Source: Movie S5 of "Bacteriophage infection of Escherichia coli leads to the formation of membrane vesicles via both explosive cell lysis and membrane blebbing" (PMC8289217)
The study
The authors add the lytic phages T4 or T7 to E. coli K-12 strain MG1655, image the bacteria live by phase-contrast and super-resolution microscopy, and ask whether phage infection is linked with the formation of membrane vesicles (small membrane-bound spheres), and how.

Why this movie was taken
It follows the membranes of an individual E. coli cell from a culture infected with phage T4; a companion movie does the same with T7. The file has no descriptive caption, so the T4 assignment comes from file order and the figure legend. Cells were on LB medium solidified with gellan gum containing FM1-43FX, a lipophilic dye that stains membranes (green). Imaging was live 3D structured illumination microscopy (3D-SIM). Single panel, 31 frames; frame interval not stated and no clock printed. The white scale bar is unlabelled; the matching figure gives 2 µm, but whether this applies to the movie bar is unsure.

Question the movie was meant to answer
What happens, if anything, to the membranes of a T4-infected cell over time?

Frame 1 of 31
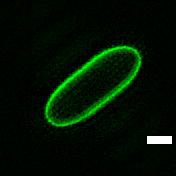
The E. coli cell still has an intact envelope: FM1-43FX traces an unbroken line around a smooth rod with two rounded poles, with no vesicle, bleb or gap along it. That envelope is an inner membrane, a thin peptidoglycan wall and an outer membrane. The wall holds the rod shape against turgor, and the two membranes lie too close together for SIM to separate, so they read as one line. The dark interior fits a cell without internal membranes whose cytoplasm gives the lipophilic dye little to bind. The rod keeps the same width, to within about 1%, along its middle third, and no septum crosses it, so division has not visibly begun.

The phage itself is unstained, so this frame cannot show whether or when infection began. From other work, T4 binds LPS and OmpC, pierces the envelope and injects its DNA. Late in infection, its holin permeabilizes the inner membrane and releases endolysin to cut the peptidoglycan, while spanins disrupt the outer membrane.

The experiment asks whether infection makes membrane leave this outline, and how: by local blebbing from a cell that otherwise keeps its shape, or by rupture, with fragments resealing into spheres. If this cell is infected, it is probably still before lysis, with its wall bearing the load.

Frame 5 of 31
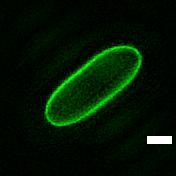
The cell keeps its envelope sealed and its rod shape, so the peptidoglycan is still holding turgor: both poles and flanks stay where they were, with no bleb, gap or released vesicle. It also does not measurably elongate, but without a frame interval this cannot be read as growth arrest by T4.

The one progressive change is inside, where the FM1-43FX signal climbs gradually from nearly dark to a diffuse haze, without spots or internal membrane outlines. FM1-43FX is a charged amphiphile that crosses intact bilayers poorly, so the haze could mean that the inner membrane is becoming leaky, perhaps through early holin lesions, and that dye is reaching the cytoplasm. However, faint bands beside the cell strengthen too, so bleaching with SIM reconstruction, or a small focus drift, could produce the same haze. Permeabilization therefore remains a guess; loss of shape or membrane breakage soon afterward would support it.

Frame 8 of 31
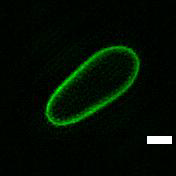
The cell is starting to lose its rod shape, probably because its peptidoglycan is giving way. One half swells outward on both flanks while its pole draws slightly inward, turning the rod into a club, whereas the other half stays narrow. The change begins subtly and is greatest by this frame. Turgor would widen a cylinder wherever its wall is softened, so uneven cutting by T4 endolysin is a plausible cause. Lysis from without or disturbed wall synthesis could look similar, and a slight tilt could exaggerate the taper.

The outline remains continuous, with no bleb or vesicle, so deformation precedes any visible membrane rupture here. The outer membrane may now be carrying more of the load, which would leave the cell fragile.

The internal haze persists, then vanishes abruptly along with the bands outside the cell. This makes imaging or reconstruction a likelier source than dye entry, and weakens my earlier permeabilization guess; the shape change is the stronger evidence of envelope damage.

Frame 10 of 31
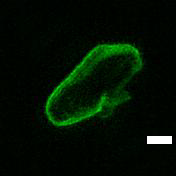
The cell's envelope now fails: one flank of the swollen half gives way within a single frame interval, after the slow deformation before it. One frame earlier the outline was still essentially closed, but it had become angular and faint at the shoulder near the swollen pole, beside where the flank then gave way. Where the continuous line was, the membrane is now folded inward at the break, with faint, ragged sheets spilling outward. The break is not yet fully clear: a dim strand, far weaker than the former flank, still runs across it from the swollen pole, set inward of the old outline like slack membrane. The other pole keeps its curve, so damage is local rather than a wall dissolved everywhere.

Rupture in the bulging half supports the idea of local peptidoglycan loss, with turgor driving the burst, as expected of T4 endolysin, though the enzyme itself is not seen. The opposite flank also broadens inward into a hazy band, probably slack membrane seen obliquely, or inner membrane pulling away; motion during SIM acquisition could add blur, and could also make the strand a trace of membrane that moved partway through the exposure.

No closed vesicle is visible yet. The open sheets have exposed edges, which lipid bilayers tend to seal, so they are a plausible source of vesicles.

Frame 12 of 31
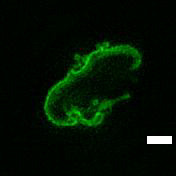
The burst cell is now a slack, open envelope, and its membrane is rearranging along the edges and the remaining flanks. The last dim strand across the break is lost, and the gap widens until the swollen pole ends in an inward-curling hook, facing a tapering sheet from the broken flank. Without turgor to stretch it, that flank buckles into folds and loops, first beside the break and then farther toward the intact pole. Curling probably reflects the energetic cost of exposed bilayer edges; in exploding Pseudomonas aeruginosa, membrane fragments curl and self-anneal into vesicles (PMC4834629). A small ring now seems to lie apart from the folds just inside the break. One frame earlier the bright tip of a fold occupied nearly the same place, so the ring is probably that fold's end cut in section rather than a resealed vesicle.

Small buds also appear on the opposite flank by the next frame after rupture, and the line beneath them then dents inward. They may be outer membrane peeling off the inner one, or simply crumpled envelope. My earlier reading of local damage was too narrow: disruption now reaches both flanks. The surviving pole stays rounded, so some wall, or the surrounding gel, probably still supports it.

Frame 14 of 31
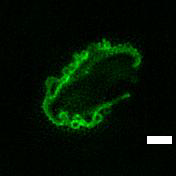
The slack envelope is now breaking down into small rounded compartments, and the disruption is spreading along the unbroken flank toward the surviving pole. The separate buds there merge into a nearly continuous beaded row. Beside the pole, the single FM1-43FX line first notches, then splits into two lines around a dark, lens-shaped space. This favours outer membrane lifting off inner membrane, as expected if the wall and its links to the outer membrane are failing, but a fold of the whole envelope could look the same.

On the ruptured flank, long folds tighten into compact loops, and at least two now look like rings with dark centres. Curling and resealing of bilayer would produce this, though the rings still touch the flank, so neither closure nor release is shown. The isolated ring I flagged earlier is gone from its place and cannot be followed, which weakens it as a first vesicle.

The hooked pole and the tapering sheet barely move, so the main opening has stopped widening while local remodelling continues.

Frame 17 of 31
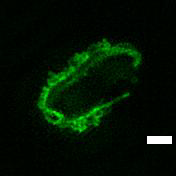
The collapsed envelope is sorting into two layers: a smoother line facing the emptied interior, and crumpled, vesicle-like membrane outside it. On the ruptured flank, rings and folds first crowd together, then a nearly continuous inner line straightens from the tapering sheet toward the intact pole, leaving the rings outside. A fainter line parallels the beaded row on the opposite flank. This could be outer membrane vesiculating off inner membrane, but FM1-43FX stains both, so folded whole envelope or shifting overlap in depth would look similar.

Separation now reaches the surviving pole, whose line thickens and partly doubles. A loop beside it opens within one frame into a lens-shaped compartment that persists. The earlier lens on the opposite flank collapses into a small flap, so it was a transient space rather than a vesicle in the making.

A faint spot in the main opening resolves into a tiny ring, separate from both edges in this section. It is the best candidate yet for a free vesicle; its fixed position suggests a hidden tether or trapping in the gel.

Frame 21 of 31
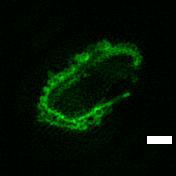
The burst envelope's two layers now separate along most of the ruptured side. The lens beside the surviving pole holds for one frame, then its inner face flattens and joins the line from the tapering sheet. By this frame one smooth inner line runs from the pole to that sheet. The lens's outer face spreads away, becomes ragged and subdivided, and links with the outer membrane cluster. I called this lens a persistent compartment, but it was a stage in layer separation.

The outer layer is probably outer membrane rounding into vesicles, while the inner line may be inner membrane or membrane still backed by wall remnants; folded whole envelope remains possible. A ring beside the tapering sheet grows rounder and keeps a dark centre, as a closing vesicle would, though it stays attached. The pole's thick line also becomes beaded, extending the vesiculation there.

The tiny object in the opening loses its faint dark centre and reads as a spot, but it neither dims nor moves. It therefore stays a candidate for a detached vesicle, too small here for its lumen to be resolved reliably. The opening itself stays stable.

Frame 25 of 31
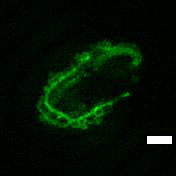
The envelope's two layers now separate around the surviving pole. The pole's thick, beaded line splits early in the interval, leaving one smooth inner line that runs from the opposite flank, around the pole, to the tapering sheet. Outside it, the outer layer breaks up into more dark-centred compartments, as expected if outer membrane, freed from the wall, is rounding into vesicles. The inner line keeps the pole's curve without turgor, so it may still be backed by residual peptidoglycan, though neither layer's identity is shown.

The ring beside the tapering sheet persists, still attached, and a smaller compartment beside it becomes clearer, so vesicle-like membrane accumulates without visible release. The opposite flank's beads blur into a smoother line with a faint fringe.

A haze fills the pole midway and then fades, probably a focus shift catching envelope above or below, which could also smooth the beads. Against the inner line near the tapering sheet, part of this haze ends in a sharp, rounded edge that outlasts the rest by a frame or two. It may be a rounded membrane body lying mostly outside this section, perhaps a resealed vesicle, or a curved flap.

The tiny object in the opening dims as the haze arrives, then brightens in the same place, so its flicker is focus rather than loss, and trapping or tethering remains possible.

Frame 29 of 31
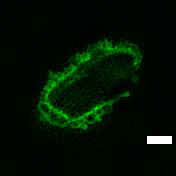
The burst envelope is close to a settled shape, and what still changes is the outer layer, which keeps rounding into vesicle-like compartments. On the ruptured flank, the inner line hardly moves while the membrane outside it sorts into a row of dark-centred rings; the small gap between the older ring and the pole, already outlined before, empties further and becomes a clear compartment. Lipid relaxing toward rounded, closed shapes would do this, and outer membrane remains the likelier source, but the rings still touch the inner line or one another, so release is not shown.

The opposite flank's beads return one frame later and then spread toward the surviving pole, where small compartments now line its outer side. Their earlier smoothing was therefore probably focus, not loss. The rounded-edged patch inside the pole fades out over the same frames, as a body leaving the section would, though real loss is not excluded.

The tiny object in the opening brightens and stays in the same place in every frame. That keeps it as the best candidate for a detached vesicle, probably held by the gel or by a tether outside this section.

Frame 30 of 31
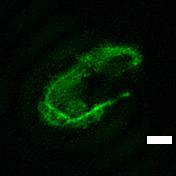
The burst envelope probably did not remodel in this single step; the plane of focus seems to have moved, so the cell is being sampled at another depth. A diffuse FM1-43FX haze suddenly fills the surviving pole and spreads along the unbroken flank, whose beads blur together, as in the earlier transient haze. Much of it is probably the envelope's curved roof or floor seen face-on. Beside the inner line near the tapering sheet, however, the haze is a distinct rounded patch with a sharp edge toward the opening, in the same place as the one that came and went earlier. A rounded body or flap lying out of the usual section would reappear like this, so it was probably there all along.

The inner line stays sharp from the pole to the tapering sheet, as a wall-like sheet extending in depth would. Most of the outer dark-centred rings lose their outlines. Small rounded bodies would do that more readily than tall folds, which mildly favours vesicles, though blur alone could explain it. The tiny object in the opening almost vanishes too, as something shallow in depth would; this says nothing about whether it is free.

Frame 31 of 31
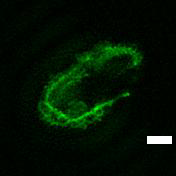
The burst envelope keeps the rounded membrane compartments it has built. The dark-centred rings outside the inner line, including the older one beside the tapering sheet, return in the same places, so their loss in the last frame was focus blur. The inner line still bends around the surviving pole, and the unbroken flank again separates into a beaded outer band and a fainter inner one. The tiny object in the opening also returns, dim but unmoved.

As the haze recedes, the rounded body inside the pole stands out with a distinct edge, about half as wide as the original cell. Its edge has now appeared in the same place in two separate focus shifts, so it is probably a lasting structure above or below the usual section rather than something newly formed. It may be a large vesicle cut near its top or bottom, perhaps resealed inner membrane, but a curved flap would look similar.

Overall, this cell deforms, bursts on one flank, then slowly rounds its membrane remnants into vesicle-like bodies. That fits vesicle formation through T4 lysis rather than blebbing from an intact cell, although the endolysin's role is inferred and free vesicles remain unproven.

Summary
An E. coli cell keeps its rod shape because peptidoglycan resists turgor; FM1-43FX shows the membranes around that wall. T4 is known to free its progeny using holin, endolysin and spanins, none of which is visible here. The frame interval is unknown, so times are frame numbers. From frames 1 to 5 the envelope is smooth and closed. By frame 8 one half is about 15% wider while the outline stays continuous, probably because the wall is weakening there. At frame 10 the flank of that half gives way within one frame interval, and sheets of membrane spill out; a dim strand still spans the break and is gone one frame later. By frame 12 the slack envelope curls and buckles, and by frame 14 folds tighten into loops and the unbroken flank becomes beaded. From frames 17 to 25 a smooth inner line separates from a crumpled outer layer, first on the broken flank and then around the surviving pole. The outer layer keeps rounding into dark-centred compartments, which remain at frame 31 beside a stable opening.

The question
Partly answered. The membranes of this cell deform, rupture and reorganize into vesicle-like bodies: frame 8 shows bulging without vesicles, frame 10 the break, frames 12 to 17 folding and beading, and frames 21 to 31 rings on the outer side. Vesicle-like bodies appear only after rupture, which supports lysis rather than blebbing for this cell. Blebbing is not excluded in general: another movie of the study (S7) shows a rod carrying dome-shaped blebs for all 31 frames without bursting. The movie does not prove that the rings are closed or released: most touch the envelope. The tiny object in the opening stays in one place from frame 12 onward and dims mainly when focus shifts, so it is probably real, but a tether outside the section cannot be excluded. One cell, with no visible phage, uninfected control or time scale, cannot establish that T4 caused this or how often it happens. The length scale is unsafe too: read as 2 µm, the bar would make this cell about 9 by 3 µm, far too wide for ordinary E. coli.

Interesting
1. The outer layer vesiculates while a smooth inner line keeps the surviving pole's curve after turgor is lost (frames 17 to 31). Outer membrane may be leaving a surface still backed by wall. I am fairly sure of the separation, unsure of the layers' identities. Separate inner- and outer-membrane markers plus a fluorescent D-amino acid for peptidoglycan would test this.

2. One half swells before its flank breaks, and the opening then stops widening (frames 8 to 14). Wall cutting may be uneven, or an existing weak site may fail. In phage lambda, endolysin released through holin lesions begins deforming the cell locally, usually at a pole, whereas secreted endolysin rounds it evenly (PMC10865782), so a local holin lesion is a candidate here. The sequence is clear, the cause a guess. Mapping rupture sites against labelled holin and labelled wall in many cells, with wild-type and endolysin-deficient T4, would test it.

3. A rounded body with a distinct edge lies inside the surviving pole, in the same place during two focus shifts (frames 23 to 25 and 30 to 31), so it is probably a lasting structure outside the usual section. It could be resealed inner membrane, perhaps enclosing cytoplasm, or a curved flap. I am fairly confident that it recurs, not of what it is. Full z-stacks, an inner-membrane marker and cytosolic GFP, or cryo-electron tomography, would distinguish these.

